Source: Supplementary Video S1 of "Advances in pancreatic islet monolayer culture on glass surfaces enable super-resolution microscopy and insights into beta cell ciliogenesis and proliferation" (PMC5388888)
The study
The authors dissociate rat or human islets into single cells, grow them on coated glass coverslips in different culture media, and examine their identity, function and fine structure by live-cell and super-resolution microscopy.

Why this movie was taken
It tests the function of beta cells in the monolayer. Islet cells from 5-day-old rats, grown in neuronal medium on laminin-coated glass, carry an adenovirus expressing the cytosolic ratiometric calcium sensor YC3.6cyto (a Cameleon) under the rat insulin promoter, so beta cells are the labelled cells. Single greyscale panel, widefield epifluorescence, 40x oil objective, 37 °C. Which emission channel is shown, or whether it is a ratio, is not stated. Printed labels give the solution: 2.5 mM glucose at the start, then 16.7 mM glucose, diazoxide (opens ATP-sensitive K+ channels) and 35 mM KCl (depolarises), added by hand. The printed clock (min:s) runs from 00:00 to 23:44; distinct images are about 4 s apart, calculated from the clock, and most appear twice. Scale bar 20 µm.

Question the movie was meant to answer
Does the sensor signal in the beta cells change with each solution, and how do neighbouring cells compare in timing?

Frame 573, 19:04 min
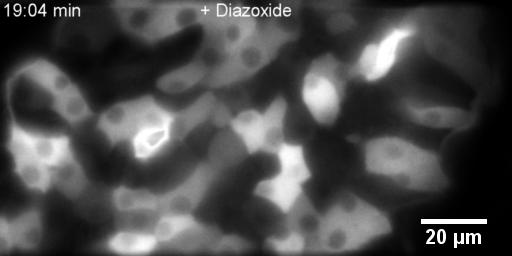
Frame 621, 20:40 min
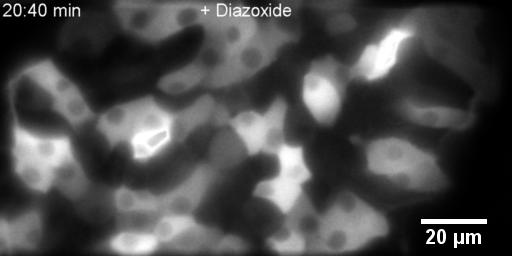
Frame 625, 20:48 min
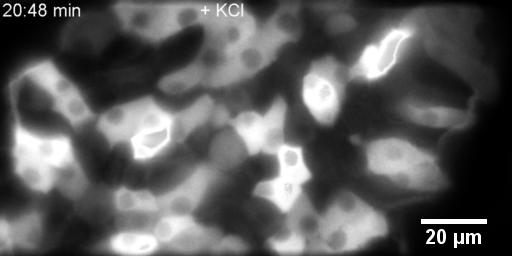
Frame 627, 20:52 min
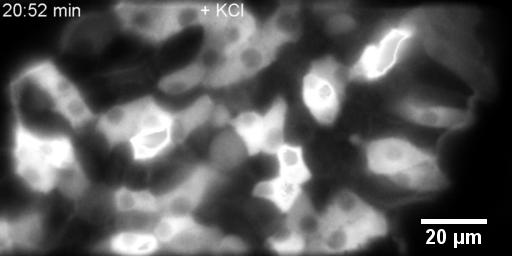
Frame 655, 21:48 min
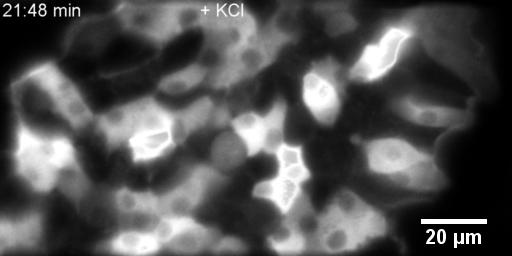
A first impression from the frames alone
A cell that kept a rounded dome for some 17 minutes straightens into an angular outline during diazoxide, before KCl. Seen: the outer cell has a smooth rounded edge through 2.5 and 16.7 mM glucose and early diazoxide. From about 18 min it becomes pointed, and by 20:20 it has a flat, cornered edge. The nuclei barely move, and the shape holds into KCl. It happens with no calcium burst. Inference: cortical tension rises or adhesion is lost locally, possibly because of calcium silence, diazoxide or vehicle, or accumulated light stress. My notes record margin retraction during diazoxide in a companion recording in the same medium, which makes a drug or stage link worth testing, but there is no time-matched control.

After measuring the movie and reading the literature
Spread beta-cell edges pull in during diazoxide stage
In both recordings of well-spread insulin-producing cells (2 of 2), parts of the cell edges began pulling in after diazoxide was added, though not in the one recording of rounded clusters, and whether the drug itself is the cause was not tested.

What cannot be settled comes first: no vehicle, mock or untreated control was filmed, so these movies cannot show that diazoxide causes a shape change, and one of the three movies does not show the retraction.

Islet beta cells on laminin spread into thin sheets. The first reader saw one cell lose its rounded edge during diazoxide, before KCl. That reshaping is real (1 cell). The sharpest bend rose from 18-19 to 32-35 degrees per 2.4 um between 18.8 and 20.6 min, without a calcium burst, and blur neither made nor removed the corner. But the corner forms nearer 19 than 18 min, and the cell was not still before. Its upper-left end withdrew at 0.2 um/min from the start, paused in high glucose, re-extended briefly after diazoxide, and then withdrew at 0.47 um/min.

Is it local? I sampled edge points at even spacing, without regard to movement, and measured each against its own brightness. In S1, 34 of 467 and 38 of 452 points moved inward more than 0.6 um in 3 min of diazoxide, against 8 and 12 outward; earlier windows had 0-1.4% inward. In S3, 15 of 134 and 18 of 119 moved inward, against 4 and 2 outward; earlier windows had 0-3.0%. Windows equally soon after glucose was added by hand gave 0% and 0.7%. In S2, two rounded clusters in another medium, 9 points moved inward and 9 outward: more motion, no net retraction. The claim is therefore limited to 2 of 3 movies, both of spread cells.

Timing favours the stage over elapsed time. S1 receives diazoxide at 15.7 min and S3 at 19.4; at 16-19 min S1 is active and S3 largely quiet. Against a simple story, outward motion also rises, S1 area is nearly unchanged at the end, and its early dip marks a disturbance at addition. In S3 processes detach and area goes from about 1.01 to 0.91.

Mechanism is untested. Calcium silence alone is unlikely, since the silent 2.5 mM stage is calm. Beta cells spread in high glucose partly through insulin and IGF2 they release, and RhoA opposes spreading (PMC7864053), so blocked release could favour withdrawal. Solvent, disturbance and light remain open, and tension cannot be told from adhesion loss.

The paper plots only calcium for these recordings (Fig. 4; Fig. S3); Fig. 6, named by the supplement, shows cilia, and Fig. S7 concerns 16 h glucose changes. Ten searches found no report of diazoxide-linked retraction. This is a lead from two movies that needs a vehicle control.

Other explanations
1. Solvent, pH or disturbance by the hand addition. For: addition is followed by a transient in S1; S2 jumped around glucose addition, with 11-13% flow retraction; solvent not stated in the passages read. Against: matched windows after glucose addition show 0%, 0% and 0.7% inward points, but that is another solution. About 30%.
2. Accumulated light or time in simple saline. For: fixed order, no untreated control, light dose per movie not stated. Against: S3 is largely quiet at the clock time when S1 is active. Two movies only. About 20%.
3. Ordinary slow motion of this lobe, for the single cell. For: 0.2 um/min retraction from the start, and re-extension soon after diazoxide. Against: 0.47 um/min later, while other edges in the field also move in. About 20%.
4. Brightness change. For: a 15% dimming gives 3.3-3.4% and 3 false sites in the 1-min flow measure, so my one-minute site counts of 5-7 in S1 and 2-7 in S2 are weak; the first minute after addition is contaminated. Against: the 3-min measure gave at most 0.8% under dimming, and the profile test is self-normalised. About 5%.
5. Focus change. For: local sharpness fell 9%; an extreme sigma 3 reversal gave 8 sites. Against: matched blur or sharpening at sigma 2 gave at most 0.9% inward over 3 min; corner survives blur. About 5%.
6. Calcium silence alone. Against: silent 2.5 mM stage is calm. About 10%.

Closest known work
NEAREST: PMC7864053 (opened, matched passages). Beta cells, rat primary ones included: low glucose gives large peripheral adhesions and stress fibres; 16.7 mM glucose for 20 min gives spreading and small protrusions, depending partly on autocrine insulin/IGF2; active RhoA prevents spreading. Same: spreading follows secretory state. Left as new: margins pulling in within minutes at high glucose after diazoxide, in 2 movies, cause untested. The passages had no mention of diazoxide or retraction.
PMC5388888 (source, opened): rounding in low glucose over 16 h (Fig. S7); different stimulus and time scale.
PMC12220942 (opened, matched passages): beta-cell swelling with glucose metabolism; no diazoxide passage matched.
PMC10641669 (opened, matched passages; abstract): glucose or KCl has little effect on the cortical actin layer; no diazoxide or retraction passage matched.
PMC3507925 (not opened, abstract): spreading cells that protrude and retract are angular, Rap1 makes them rounder.
Ten searches found no report of diazoxide-linked beta-cell retraction; they match titles and abstracts only.

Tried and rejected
My earlier claim of repetition in all three movies: withdrawn, because unselected edge points in S2 show no net inward motion. One-minute site counts: kept only for timing; their first controls used a different lag and threshold, and matched controls give up to 3 false sites with dimming and 5 with sharpening in S3. Raw optical-flow divergence: follows brightness. Outline threshold 0.6 for the corner: unstable. Whole-field area: follows calcium brightness, no clear net loss in S1 before KCl. Focus as cause of the corner: rejected. KCl-stage shape changes: set aside, since brightness jumps and added KCl may make the solution hyperosmotic (inference).

